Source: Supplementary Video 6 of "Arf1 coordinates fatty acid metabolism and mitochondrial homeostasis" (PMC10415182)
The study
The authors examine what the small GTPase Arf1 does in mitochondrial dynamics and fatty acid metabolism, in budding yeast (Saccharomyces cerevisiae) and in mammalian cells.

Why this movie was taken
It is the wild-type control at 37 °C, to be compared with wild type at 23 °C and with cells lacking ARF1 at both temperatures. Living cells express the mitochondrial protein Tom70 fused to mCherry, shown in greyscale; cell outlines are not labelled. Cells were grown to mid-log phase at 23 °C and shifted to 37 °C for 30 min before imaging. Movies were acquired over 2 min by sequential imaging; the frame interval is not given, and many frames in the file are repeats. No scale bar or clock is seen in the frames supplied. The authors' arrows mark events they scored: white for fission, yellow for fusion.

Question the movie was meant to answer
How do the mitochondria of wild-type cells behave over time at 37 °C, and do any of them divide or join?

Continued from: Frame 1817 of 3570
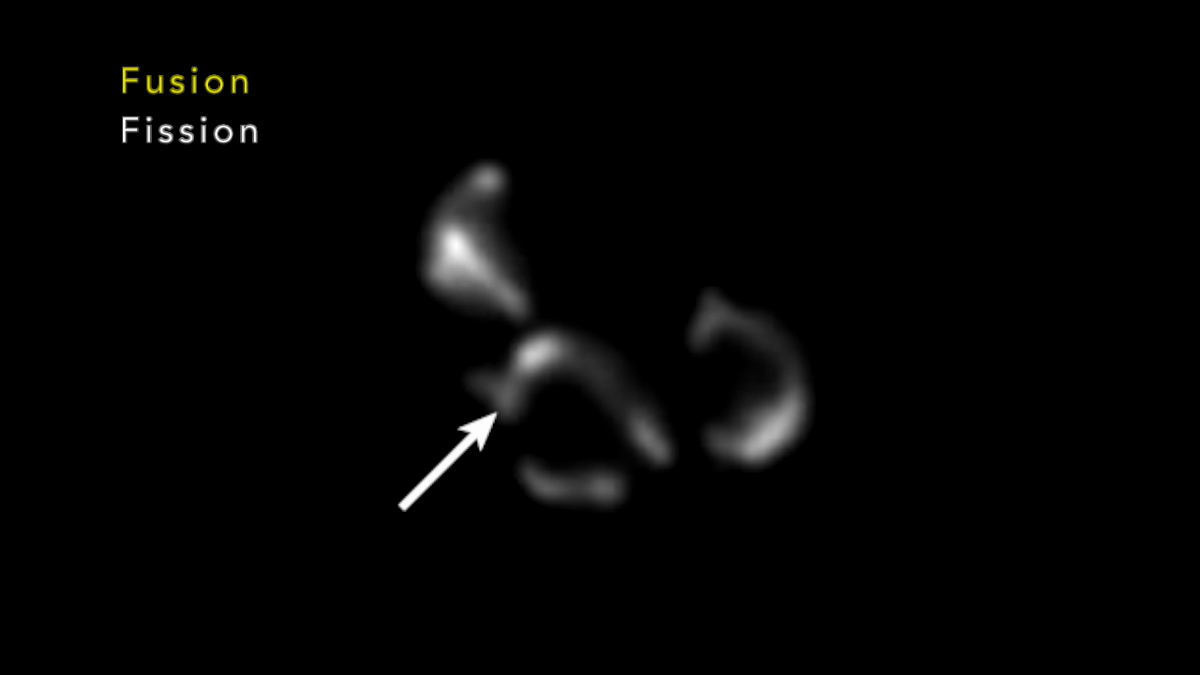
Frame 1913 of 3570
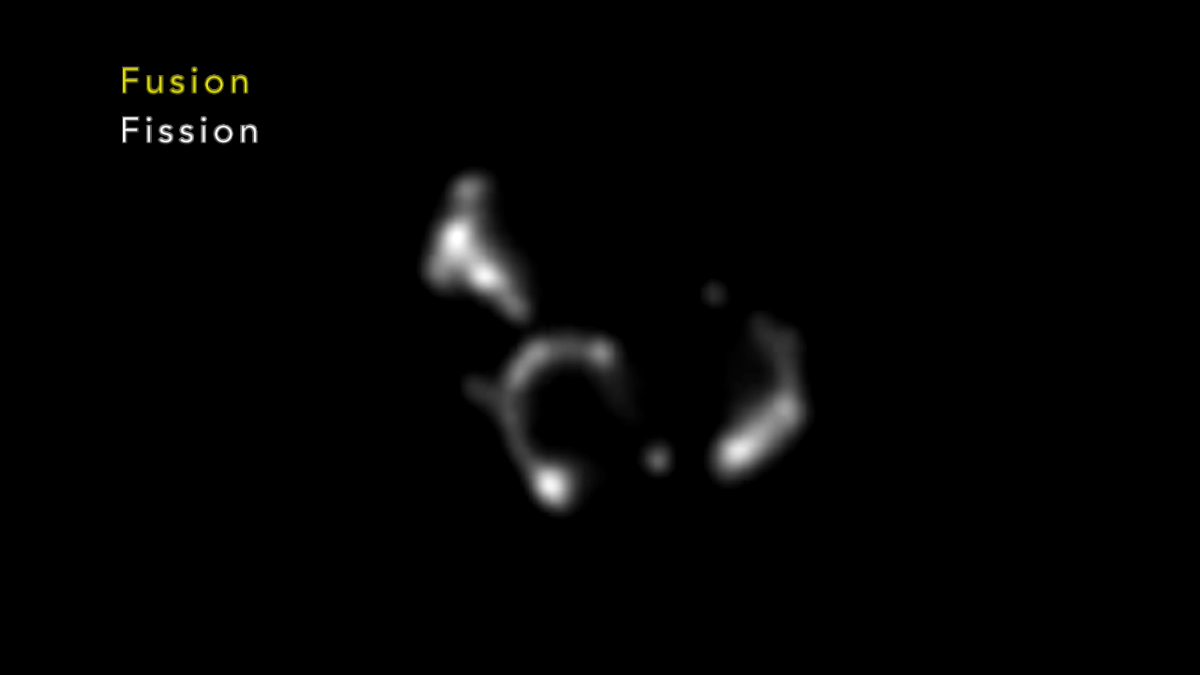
The C-shaped mitochondrion briefly regains its lost arm, then parts again at the stump, which is the site of the second fission arrow. The severed rod first extends toward the stump and a thin, continuous link spans the gap for about four images. That link then thins, and a clear gap reopens just before the record ends. The first gap, which lasted about half the clip, was therefore not final. Either the first break was a dim link tilted out of focus, or the ends were cut, rejoined and cut again. The authors mark no fusion here, which fits the first option, and the arc's opposite arm dims meanwhile, so tubules are shifting in depth. Dnm1 could be severing the thinned link, but this last gap is too short-lived to prove it.

The dots, bulb and full C then return together, so the clip has almost certainly restarted. That return is neither refusion nor fragmentation, and the replay will not add independent events.

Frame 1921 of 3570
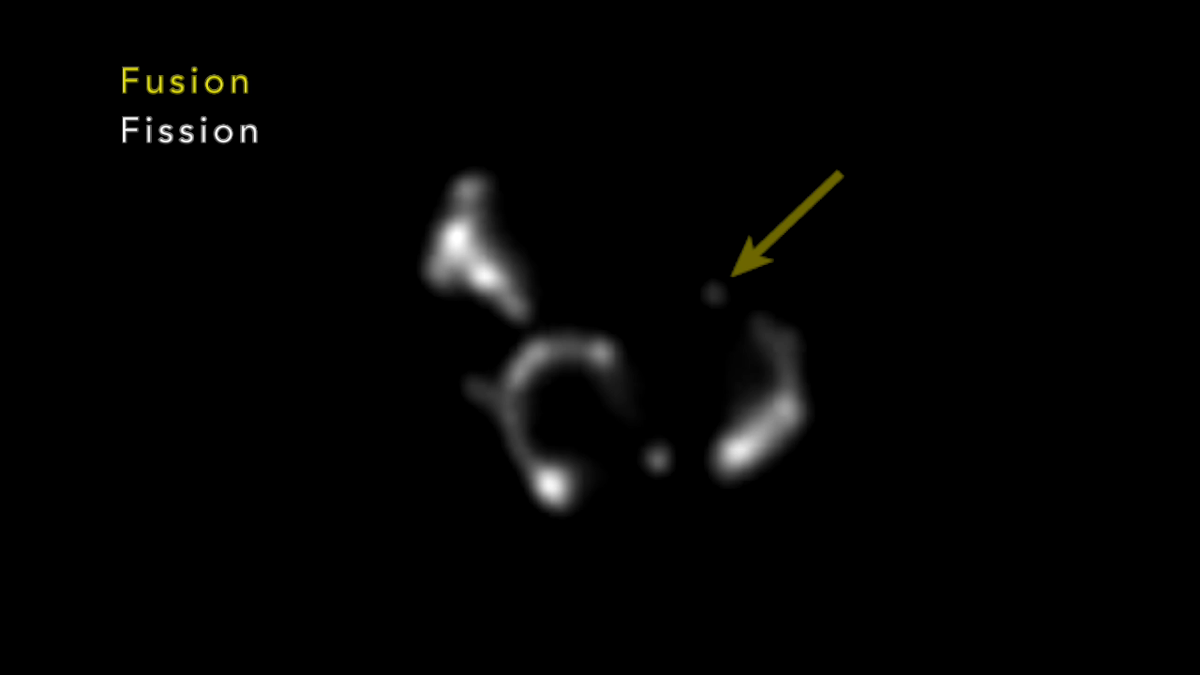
The mitochondria themselves have not moved since the clip restarted. What is new is that the authors mark the faint dot beside the crescent's dim tip as a fusion site. The crescent's continuity with this dot, unmarked in the first pass, is evidently the event they scored.

The two are still separate here, with a gap somewhat wider than the dot. That is probably too wide for Fzo1 on facing outer membranes to bridge, so the fragment would have to drift in, or the crescent's tip extend, before docking.

If the dot is a true fragment, fusion would return a small mitochondrion to a larger one and let it share contents. However, both the dot and the crescent's tip have weak Tom70 signal, as expected for membrane partly out of focus. An existing dim link that later rises into view therefore remains a serious alternative.

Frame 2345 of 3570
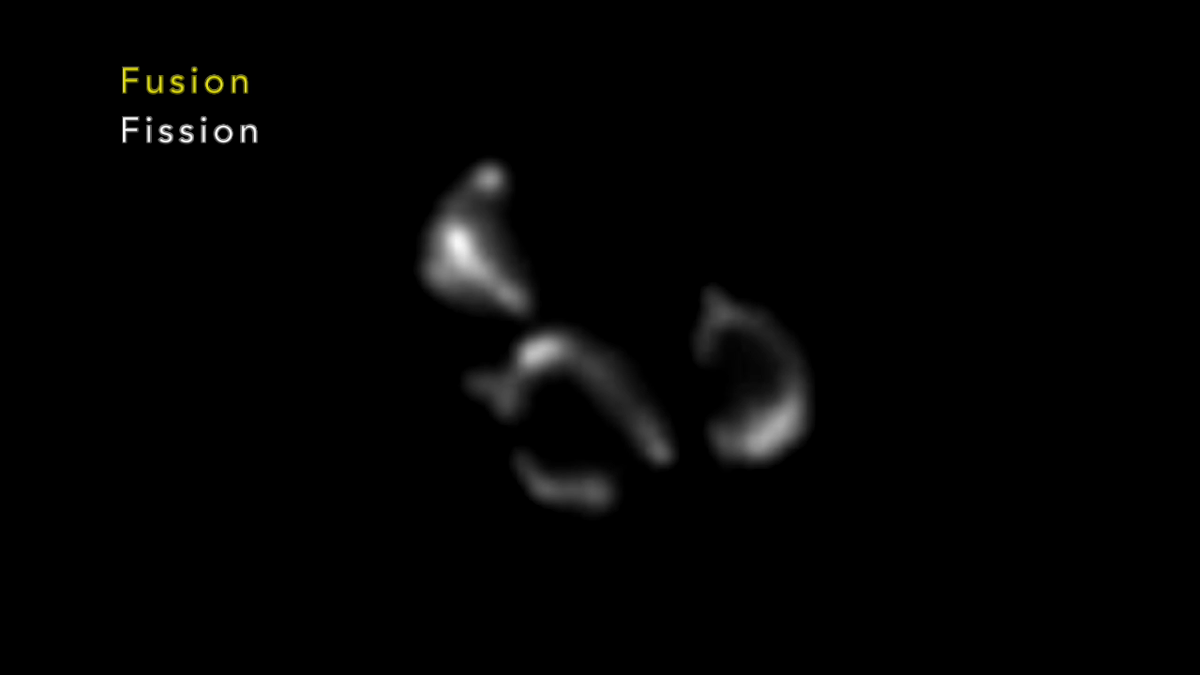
Two small mitochondrial pieces appear to rejoin longer tubules, both at sites scored as fusion. The crescent's tip lengthens until it meets the first dot, which barely moves. The contact holds for a few images, thins almost to a gap, then re-forms and lasts, and the tip later curls and forks as one piece. That order fits repeated docking before Fzo1-driven outer-membrane fusion, with Tom70 able to spread across the join, but a tip moving in and out of focus could look the same.

The second arrow shows that the authors also score fusion at the C's opposite arm, which was unmarked in the first pass. The arm swings close to its dot, which is briefly distinct beside it, then merges with it and stays joined as a straighter tubule. This case is less secure, because a faint streak already ran from the arm toward the dot, so an existing link may have come into focus.

Meanwhile, the C's other arm parts from the bulb again, as expected in a replay, and the severed rod again meets the opposite arm for a time, unmarked, before leaving it. If all the scored events are real, this mitochondrion gains membrane at one end while losing it at the other.

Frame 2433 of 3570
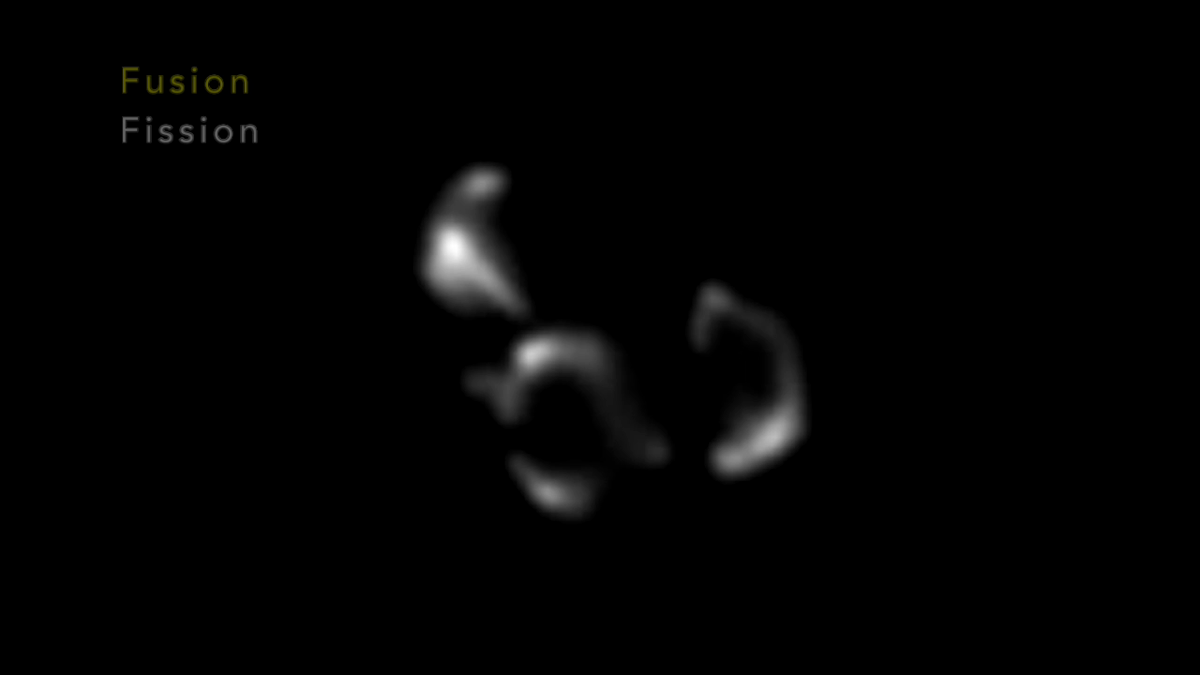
The C-shaped mitochondrion briefly reconnects with its severed rod, then parts from it again, the same closing sequence seen in the first pass. The gap first narrows, then a continuous link of fairly even Tom70 signal spans it. The link thins next to the stump, and a gap reopens and widens slightly through the last images. This fits a final Dnm1-driven cut, but the replay adds no independent support, and the gap lasts only about five images. The record ends too soon to exclude a link tilting out of focus, especially as the rod shortens and dims at its far end.

The two scored fusions hold: the crescent's forked tip resolves into a hook but stays in one piece, and the C's opposite arm dims sharply yet remains faintly traceable to its tip. Such dimming without a break suggests tubules moving in depth, so loss of signal alone is weak evidence for fission here.

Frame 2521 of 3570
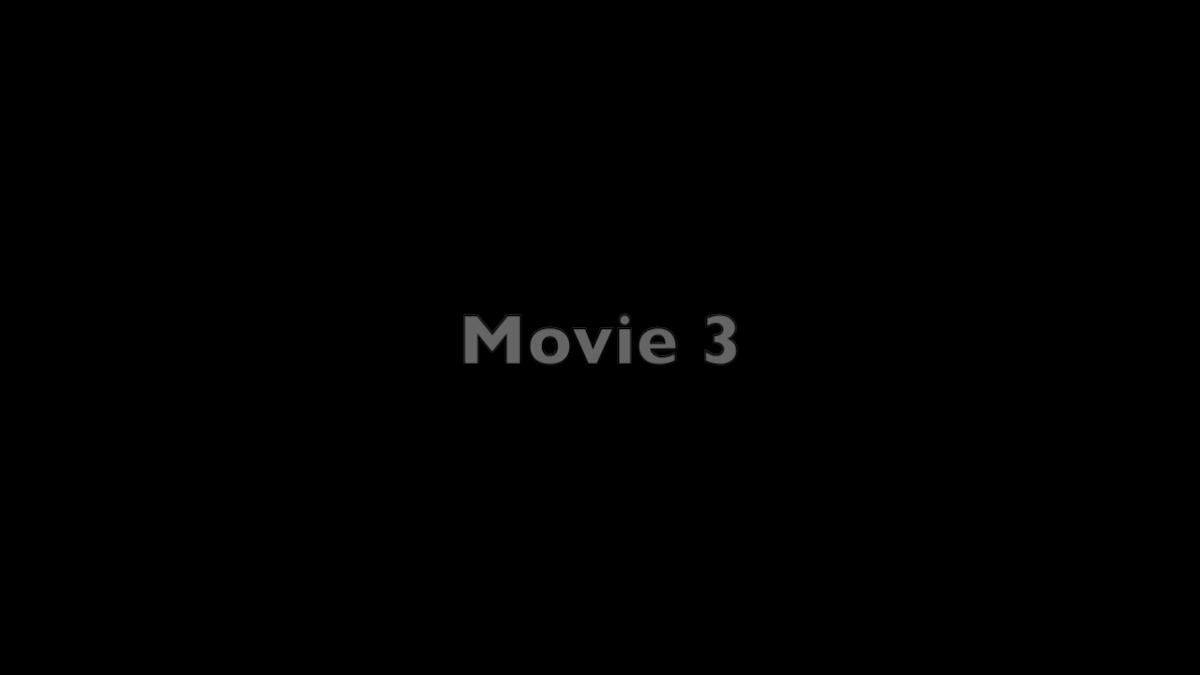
The second set of mitochondria shows no further change before its record ends. The rod is still parted from the C-shaped tubule's stump, the crescent remains one hooked piece, and the C's opposite arm is still faintly continuous to its tip. The cut to the "Movie 3" card removes them from view and is not a biological event.

Two fusions were marked here, and two fissions on the same arm, one at the neck beside the bulb and one at the stump, beside one of each in the first clip. Both reactions therefore probably continue in wild-type mitochondria at 37 °C, without the network collapsing into fragments or a single closed net. These events are weaker than the first clip's, because dim tubules were moving in depth and the arm reconnected before parting again. The cluster's tip stayed beside the arc without joining, so contact probably needs productive Fzo1 docking as well. A third clip could add independent events, but selected examples still cannot give rates.

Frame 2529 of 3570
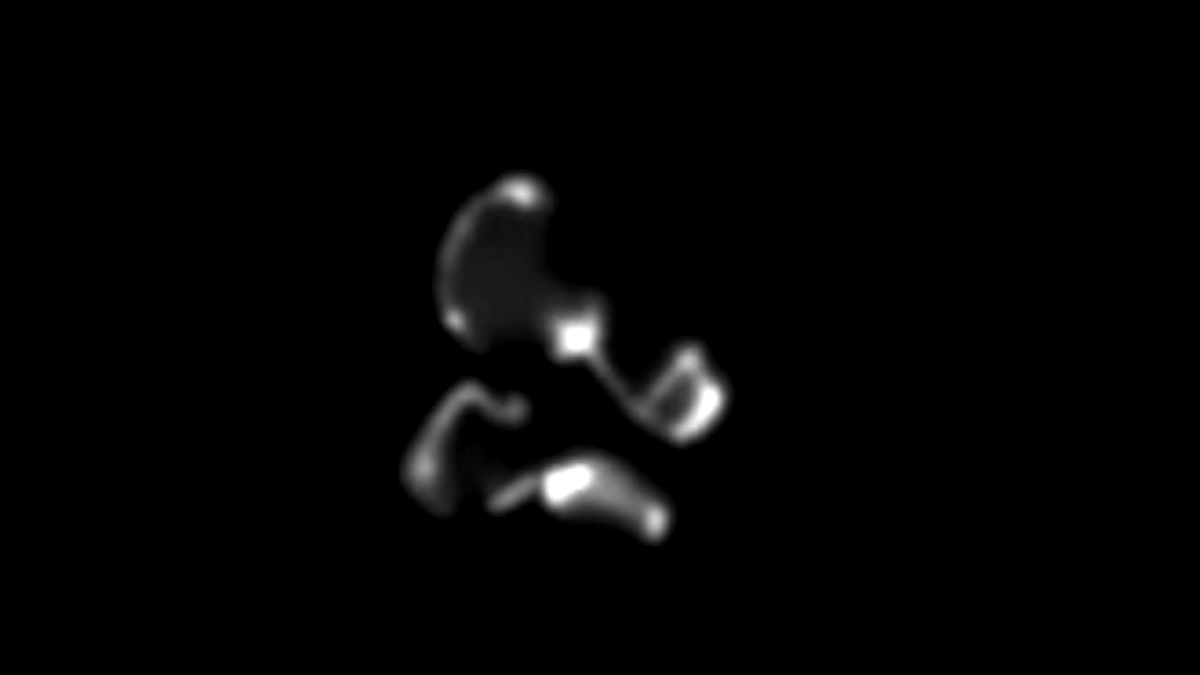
A third set of mitochondria appears, and these wild-type mitochondria again form several separate tubular pieces rather than one closed net or scattered fragments. One piece is a slender arc. A second has a compact, bright node tied by a thin tubule to a closed loop. A third is a bent tubule with a bulbous end, and a fourth is a broad body with a narrow arm. Without cell outlines, some may belong to different cells or to a mother and bud.

The loop probably arose when a tubule joined itself or a side branch, though crossing tubules could look the same. The node and the bright patch on the broad body are probably stacked or upright membrane. Faint Tom70 haze between the arc and node may be out-of-focus mitochondria, so their separation is uncertain.

The thin link to the loop could be cut, and the narrow arm's tip lies near the bent tubule's dim lower end, a possible fusion pair. No arrow marks either, and this starting state shows no event.

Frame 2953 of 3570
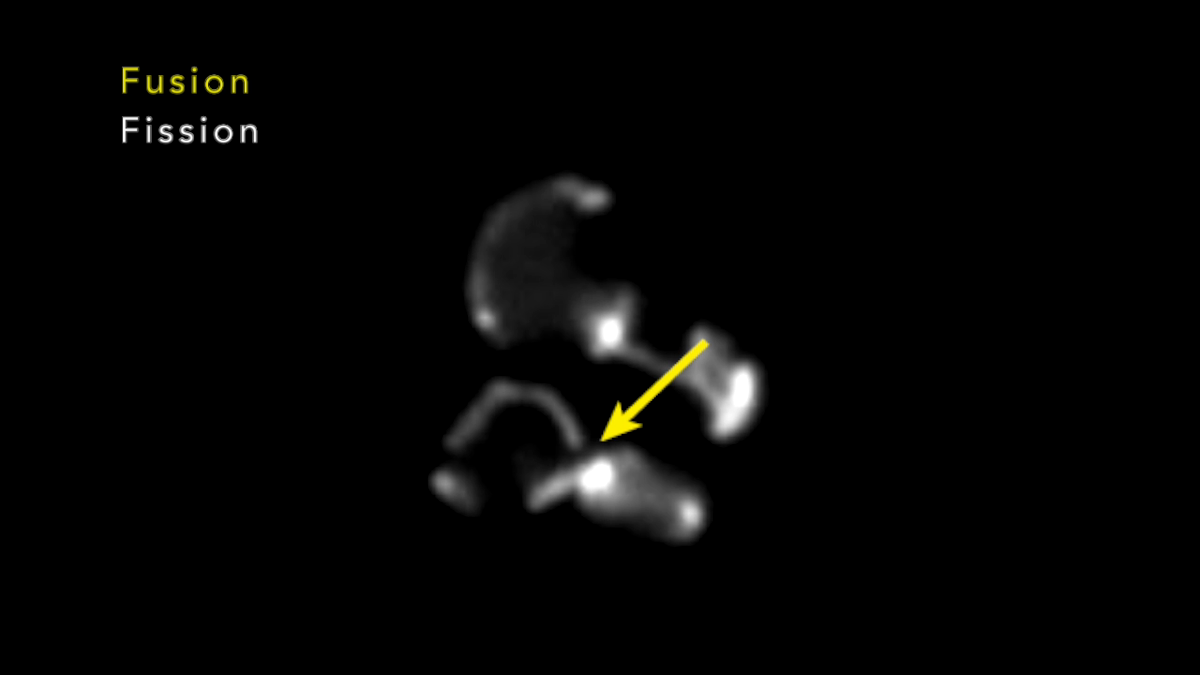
The bent tubule sends its free end toward the broad mitochondrion and almost docks there, at a site scored as fusion. The end stays well away for most of the interval, then swings down and lengthens late, stopping across a narrow, dim gap beside the bright patch. Movement along actin or a shift of membrane within the tubule could bring it there. Fzo1 could now tether the surfaces, but joining is not yet shown.

Earlier, the tubule's limb thins to a faint link with its lower bulb and then regains its continuity, at the first scored fusion site. Fusion could restore it, but the link never goes fully dark and no arrow marks a preceding break, so a tubule leaving and re-entering focus is a serious alternative. Soon afterwards the bend thins in the same way and recovers, unmarked. The tubule finally separates from its bulb across a nearly dark gap, possibly by Dnm1 scission, though this is unmarked and very recent.

The neck of the broad body's narrow arm dims for more than a third of the clip without vanishing, then recovers, while the looped piece keeps its thin link.

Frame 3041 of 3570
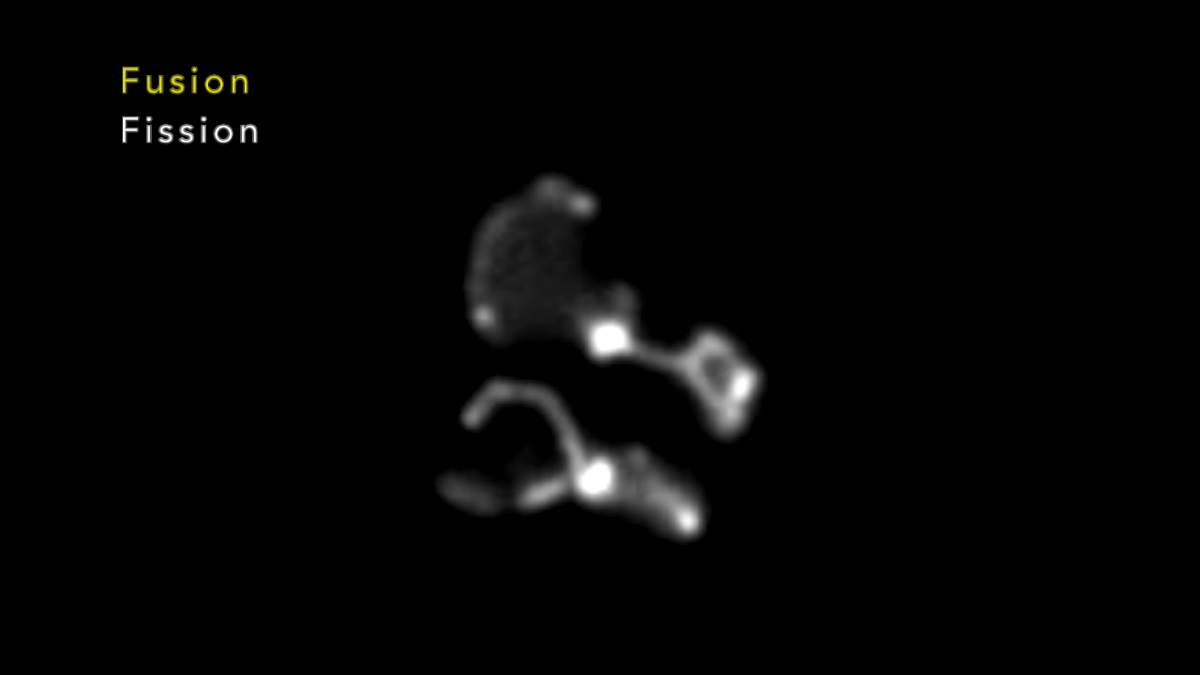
The bent tubule now joins the broad mitochondrion at the scored fusion site. Its tip closes the narrow gap to the bright patch almost at once, and Tom70 signal then stays continuous into the patch to the end of the interval. Approach, closure and lasting connection fit docking followed by Fzo1-driven outer-membrane fusion. Overlap with the bright patch could still hide a boundary, and inner-membrane fusion is untested.

The tubule's opposite end remains apart from the lower bulb and draws back further, which strengthens the case for the unmarked Dnm1 cut, although the link could have left focus. If both events are real, the tubule has exchanged partners, much as the swelling did in the first clip.

The severed bulb dims and lengthens toward the broad body's narrow arm, leaving only a small gap. This probably reflects tilting or spreading, and no joining is seen. Meanwhile the loop opens into a clear ring, still tied to its node by the thin link, supporting a true closed loop.

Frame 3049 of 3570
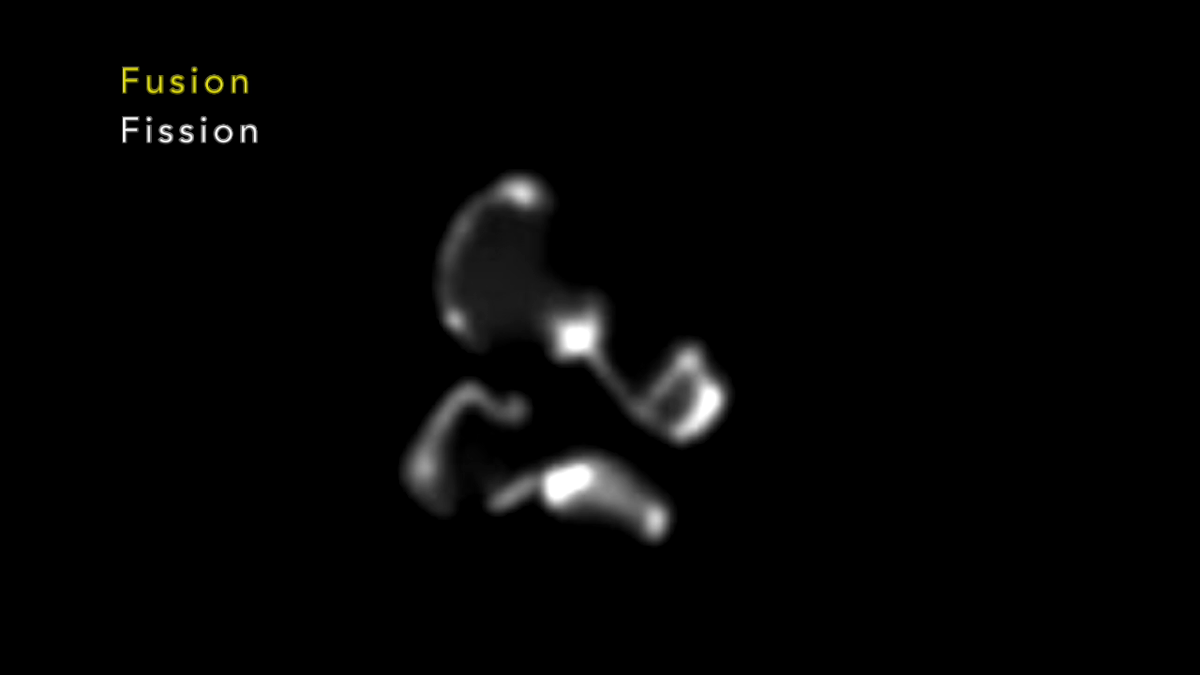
The bent tubule has not separated from the broad mitochondrion or regained its bulb. Its curled free end, the continuous limb down to the bulb, and the gap from the broad body all return in one step to the opening arrangement, so the clip has almost certainly restarted. This is neither fission nor refusion, and the replay will not add independent events.

The reset does allow a direct comparison of start and end. The tubule begins joined to the bulb and ends joined to the broad body, as expected if Fzo1-driven fusion and probably Dnm1 scission swapped its partner. The loop and its thin link to the node are present at both times, so that link survives considerable bending, and a slender tubule is not necessarily about to be cut. The broad body's narrow arm is also attached at both times, and its neck only dimmed in between, so it was more likely thinned or out of focus than cut and rejoined. No arrow marks a site yet.

